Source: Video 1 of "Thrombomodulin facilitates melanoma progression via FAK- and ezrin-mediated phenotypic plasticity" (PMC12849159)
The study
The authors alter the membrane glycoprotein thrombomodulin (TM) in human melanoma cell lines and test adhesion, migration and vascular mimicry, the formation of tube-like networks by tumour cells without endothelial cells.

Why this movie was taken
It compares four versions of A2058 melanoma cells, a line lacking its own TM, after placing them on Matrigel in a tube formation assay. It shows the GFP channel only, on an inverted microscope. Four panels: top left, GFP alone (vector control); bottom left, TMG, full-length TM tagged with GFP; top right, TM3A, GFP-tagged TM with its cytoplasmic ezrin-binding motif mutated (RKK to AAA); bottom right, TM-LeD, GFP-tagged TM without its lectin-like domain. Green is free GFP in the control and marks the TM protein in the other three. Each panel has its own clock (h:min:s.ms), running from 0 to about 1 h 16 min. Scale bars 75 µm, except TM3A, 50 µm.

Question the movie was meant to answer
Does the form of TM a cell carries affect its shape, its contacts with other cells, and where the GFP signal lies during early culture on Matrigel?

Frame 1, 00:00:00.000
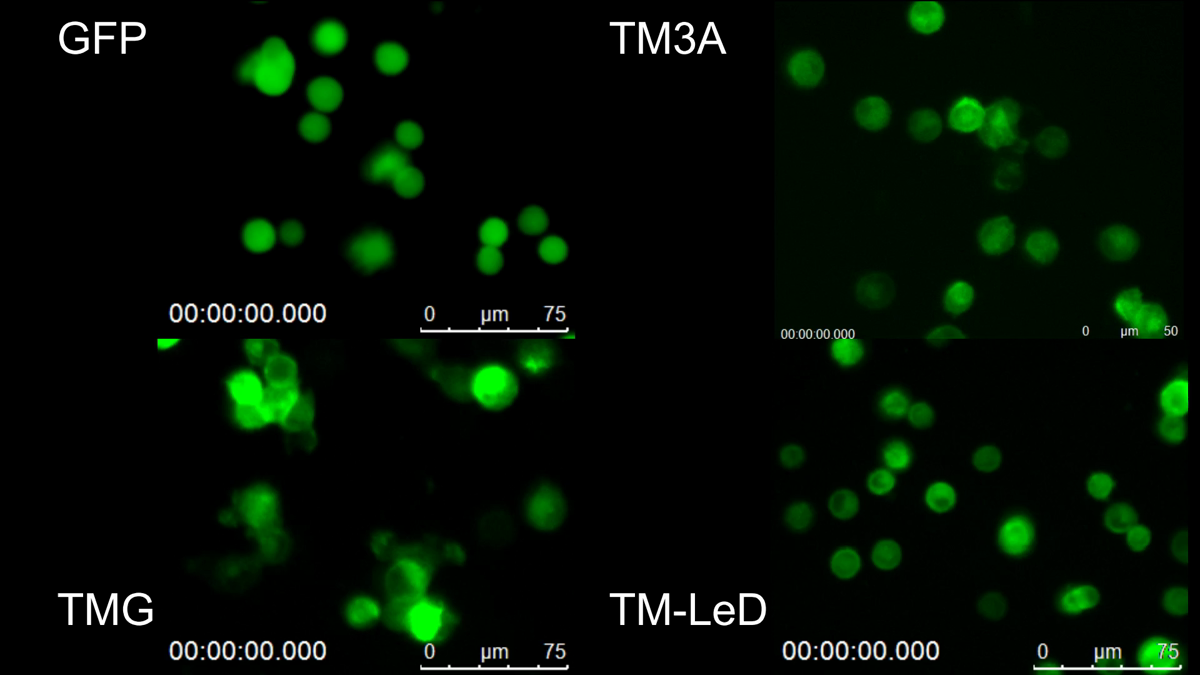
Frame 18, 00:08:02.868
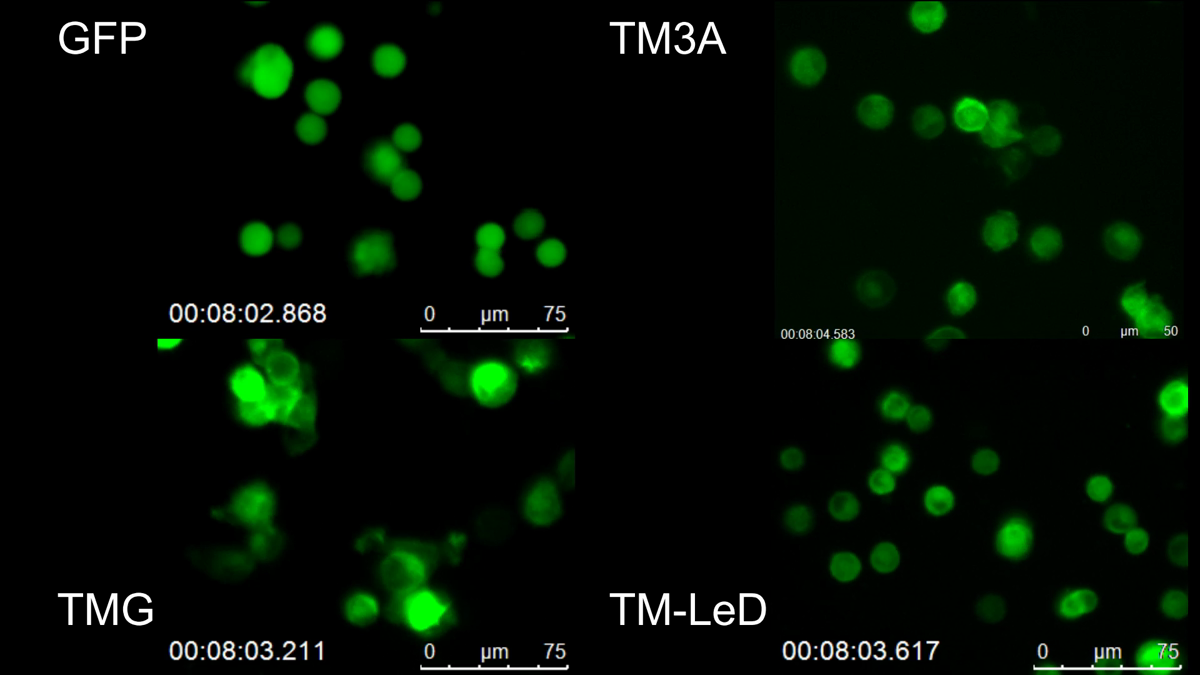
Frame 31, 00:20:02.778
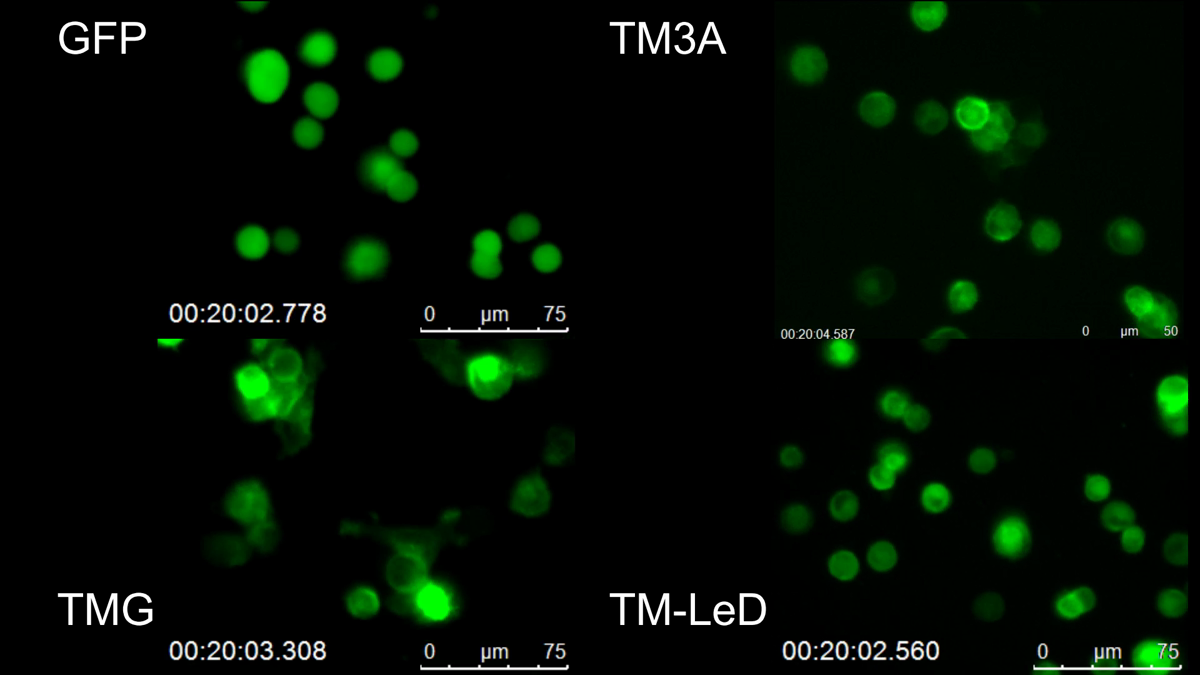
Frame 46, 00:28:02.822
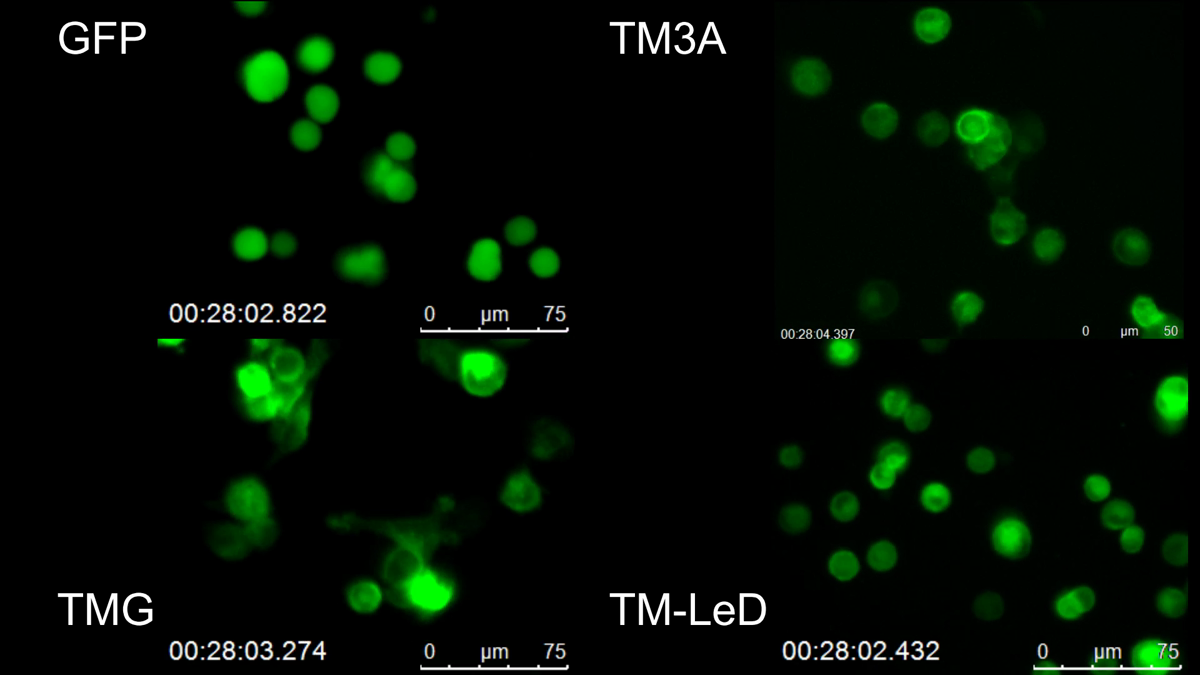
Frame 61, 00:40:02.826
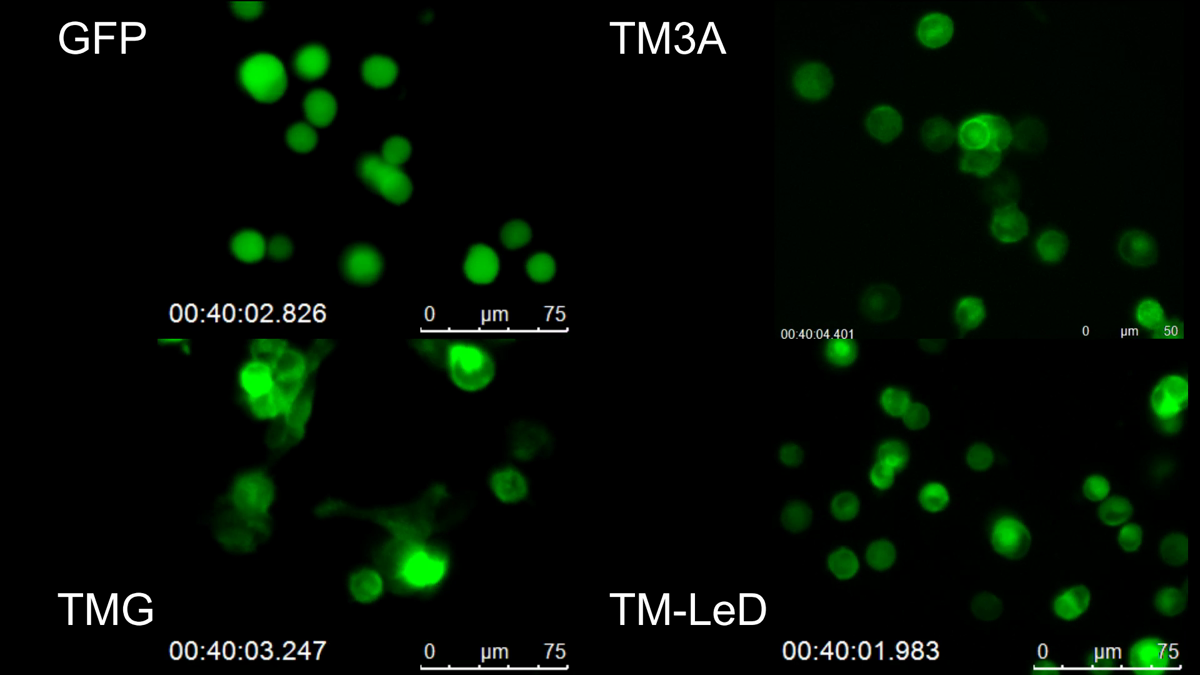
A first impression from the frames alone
TMG cells converge for most of an hour before the labelled chain closes. Rough contact-sheet estimates put the horizontal distance from the clump to the right-hand cell at about 150 µm at 0 min, 125 µm at 48 min and 105 µm at 76 min. The upper-right cell, which the notes did not follow, goes from about 125 to 105 to 90 µm and stays rounded with no visible labelled bridge to the clump. More than half of this approach comes before the last labelled gap closes at 60-64 min. Widely spaced control cells keep almost the same spacing, so camera drift does not explain it. Cells on soft gels are known to deform the matrix and sense each other through it. I infer that gel traction, or links made by unlabelled cells, draws the field together first, and that visible bridges follow or stabilise the approach. Crawling by the round cells is the main alternative.

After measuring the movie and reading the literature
Melanoma cells gather after early, faint links
In one filmed field, melanoma cells carrying full-length thrombomodulin draw together by tens of micrometres in an hour while control cells do not, and the bright-field movie shows that many had touched a neighbour within 12 minutes, although one gap stayed open while cells on its two sides approached.

The force behind the gathering was not tested: there are no beads or cuts, and gel texture could be followed in the control panel but in only 30 of 891 patches of the TMG panel.

The gathering itself is real in this one field. Horizontal distance from the clump falls from 152 to 123 to 104 µm for the right-hand cell and from 126 to 104 to 88 µm for the upper-right cell at 0, 48 and 76 min, matching the first reader. Bright-field tracks agree. All 22 TMG pairs over 90 µm apart shorten, by 38 µm on average, against 1 µm for 27 GFP pairs and 3 µm for 37 TM-LeD pairs. TM3A pairs average -2.8 px. About 70% of the approach precedes closure of the last visible gap.

Bright-field changes the meaning of "before bridges". Of 9 tracked cells, 6 clearly touch a neighbour at 0 min, 1 is uncertain and 2 are free. Those 2, the right-hand cell and a dim cell, are reached by a neighbour's process at 8-12 min, and both then begin to approach the left node: 0.0 and 0.2 µm per step before, 2.8 and 3.0 after. Horizontally, more of the early shortening lies right of the gap than across it (28 against 4 µm, or 19 against 10 with another reference cell). I infer that pulling along early links, many dim in green, is the likeliest main driver (55%).

Several measurements go against this. The left-right gap is open until 56-64 min, yet 18 of 20 pairs across it shorten by more than 10 µm by 56 min, and fractional shortening is about the same across it (19%) as within each side (15% and 22%). The right-hand and dim cells move in step across a cleft until 40-44 min. Touching control cells do not gather. A ring closed above the field could explain the first point, but is unseen. Gel traction, the first reader's idea, thus remains open at 30% as main cause.

Fig. 6F prints these fields in both channels with arrows at the arms; Fig. 6G counts protrusions. Figs 2, 4 and 5 show end points or fixed cells. The text reports cell-cell association before tube formation, not distances. Contractile gathering on Matrigel is known, as are contracting melanoma bridges in 3D. What is left is a measured case in one A2058-TMG field, which was already clumped at 0 min, so the effect cannot be assigned to thrombomodulin from this movie alone.

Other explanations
1. Gel traction between cells not in contact: main cause 30%, some contribution 50%. For: points (a)-(c), and contraction with local gel movement is established on Matrigel. Against: two cells start approaching only when a process reaches them, and left node to small cell stays 78-80 µm until 36 min before falling, not a uniform pull. Gel motion untested: the texture method followed drift in the GFP panel (304 of 830 patches) but failed in TMG.
2. Crawling of round cells, main cause about 13%. For: no fixed landmark separates crawling from pulling. Against: right-hand and upper-right cells keep 67 to 58 µm spacing while moving.
3. Drift, zoom or focus, under 2%. Both channels agree; pair distances cancel drift; GFP and TM-LeD spacing holds.
4. Different start, not TM form, causes the difference between panels: open. The TMG field is already clumped and protrusive at 0 min.

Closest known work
Nearest, PMC6834294 (opened at passages): endothelial, mesenchymal and epithelial cells on Matrigel condense into networks by contractility, cells and local gel moving together. Same: contraction-like gathering within hours. Differs: denser cultures, other cells, gel movement tracked, holes enlarge.
PMC5338862 (opened at passages): melanoma cells in 3D Matrigel form bridges that contract and pull aggregates together; in one example the aggregate moves before the cable forms. Differs: 3D, days, no thrombomodulin.
PMC9424768 (opened at passages): smooth muscle cells on Matrigel with collagen migrate directionally, traced to traction sensing; 18-24 h.
PMC6327038 (search listing only).
Left as new: only measured distances and link times for one A2058-TMG field.

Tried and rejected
First tracking had misplaced seeds and poor scores in the Y cluster; reseeded. Gel texture as natural beads: first attempt hit search limits, second failed in TMG, and the TM-LeD background looked static and may be a camera pattern. The GFP Y-arm track slid off target. My first draft said the right-hand cell was joined from 0-8 min; the close-up shows a small space at 0-4 min, so this is corrected to about 8-12 min, and the claim that nearly all shortening lies within linked groups is withdrawn.

